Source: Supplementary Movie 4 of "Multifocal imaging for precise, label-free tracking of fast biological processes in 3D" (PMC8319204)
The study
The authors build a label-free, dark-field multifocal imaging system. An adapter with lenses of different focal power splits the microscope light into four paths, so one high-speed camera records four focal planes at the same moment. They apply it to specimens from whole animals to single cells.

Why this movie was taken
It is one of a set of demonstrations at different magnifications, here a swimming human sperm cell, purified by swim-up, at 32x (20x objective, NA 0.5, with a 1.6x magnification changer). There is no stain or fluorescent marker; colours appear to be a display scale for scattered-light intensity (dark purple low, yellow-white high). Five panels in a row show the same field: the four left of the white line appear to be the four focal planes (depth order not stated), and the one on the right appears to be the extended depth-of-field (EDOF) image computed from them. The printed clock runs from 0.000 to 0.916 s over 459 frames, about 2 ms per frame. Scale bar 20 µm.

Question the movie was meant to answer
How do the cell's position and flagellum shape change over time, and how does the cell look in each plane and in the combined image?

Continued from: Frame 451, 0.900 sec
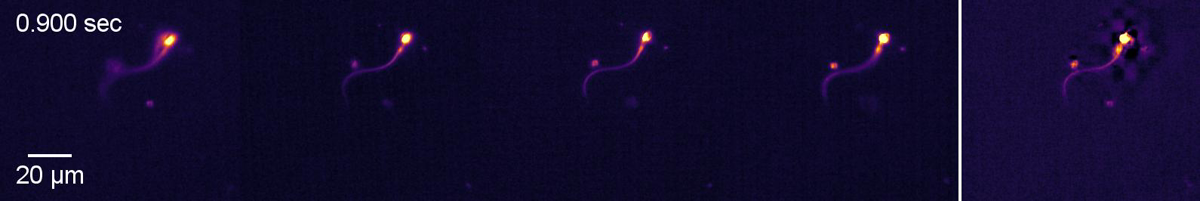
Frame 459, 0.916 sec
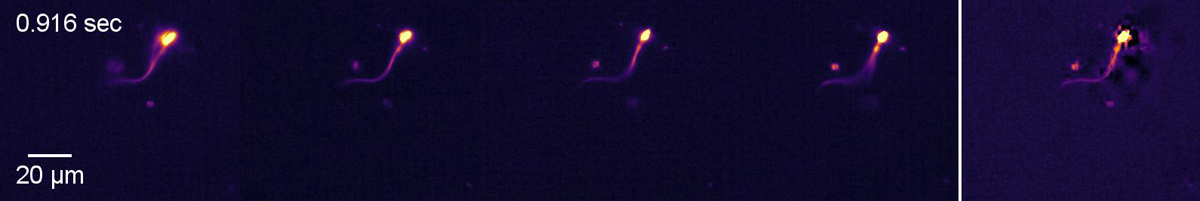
The flagellum carries the opposite bend from behind the head out to mid-tail, while the older hook leaves through the tip. The new bend's apex moves from about 14 to 21 µm behind the head in 16 ms, roughly 440 µm/s in projection. It sharpens as the distal tail unwinds to nearly straight. The proximal tail straightens with no clear successor, so basal sliding is probably between reversals.

Depth repeats too: the mid-tail sharpens in the first plane as the bend arrives and blurs in the fourth. Together with head scattering rising to saturation, this closely matches 0.780 s, 136 ms earlier. The bright end-on tip that followed then has not appeared when the movie ends.

The head gains less than 1 µm, another slow phase. Across the recording, bend sense and depth repeat at about 7.4 Hz while head scattering repeats twice as often, and the cell keeps gaining ground, fastest while the head swings. A 15 Hz beat in a cell rolling once per two beats explains all three; proving it would need the flagellum's three-dimensional shape measured relative to the head.

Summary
Human sperm swim by sending bends along a single flagellum; from other work, dynein-driven sliding of axonemal microtubules makes these bends. This cell beat steadily throughout. A new bend passed the middle of the tail about every 34 ms and ran to the tip in projection at roughly 520-680 µm/s, or faster for the second bend of each pair (for example 0.028-0.054 and 0.498-0.520 s). Hooks came in same-sided pairs, first one way and then the other, and the full pattern repeated about every 136 ms (7.4 Hz). Head scattering followed twice that rhythm, with ring-like dim phases about every 67 ms (near 0.138, 0.206, 0.268, 0.340 s and onward).

The head swung about 4-6 µm sideways once per slow cycle, yet swimming continued. It moved about 41 µm head-first in 0.916 s, roughly 45 µm/s and 6 µm per slow cycle, close to the 49 µm/s average reported for human sperm (PMC8249298). Forward movement was pulsed and was fastest, about 75 µm/s, during the large swing, so recoil was sideways and did not cancel progress. The best reading is a beat near 15 Hz in a cell rolling about 7.4 times per second, not proven here.

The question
The movie answers it partly. Projected position and shape are clear: the head moves along a slightly zigzag but broadly straight path from 0.000 to 0.916 s, while the flagellum passes from a shallow S (0.000) through distal hooks (0.212, 0.712) to a mid-tail bend (0.916).

The planes differ as expected for a three-dimensional beat. At 0.524 s the first plane shows the distal tail sharply but the proximal tail blurred, while the fourth shows the reverse. The EDOF image joins these parts into one nearly complete tail, but adds dark patches around the saturated head. Absolute depth and true three-dimensional shape cannot be read, because plane order and spacing are not given here.

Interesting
First, tail curvature varies at 7.4 and 22 Hz with almost nothing at 15 Hz. Alternating 15 Hz bends in a cell rolling at 7.4 Hz give exactly these sum and difference frequencies; a 7.4 Hz beat with a strong second harmonic does not, though one with a strong third harmonic would. The tail's focus shows the same two frequencies. The depth order also reverses with bend sense: the second hook of a pair blurs in the first plane when pairs curve one way and in the fourth when they curve the other. Human sperm elsewhere roll one way at 7.8 ± 2.7 turns per second (PMC8249298). Reconstructing the flagellum in a frame fixed to the head would test it.

Second, head scattering rises and falls at about 15 Hz in all four planes together. A depth shift alone should brighten some planes as others dim, so a flattened head turning between face and edge twice per roll is more likely; I am fairly sure, though tilt may add to it. Unsaturated imaging with an asymmetric head marker would show the direction of roll.

Third, the path stays fairly straight despite strong yaw. Simulations show that rotation lets sperm with asymmetric beats swim progressively (PMC11809349), but that this cell's beat is asymmetric is a guess. Longer tracks of many cells, relating roll rate and beat asymmetry to path curvature, would test it, including in viscous medium, where rolling is often suppressed.

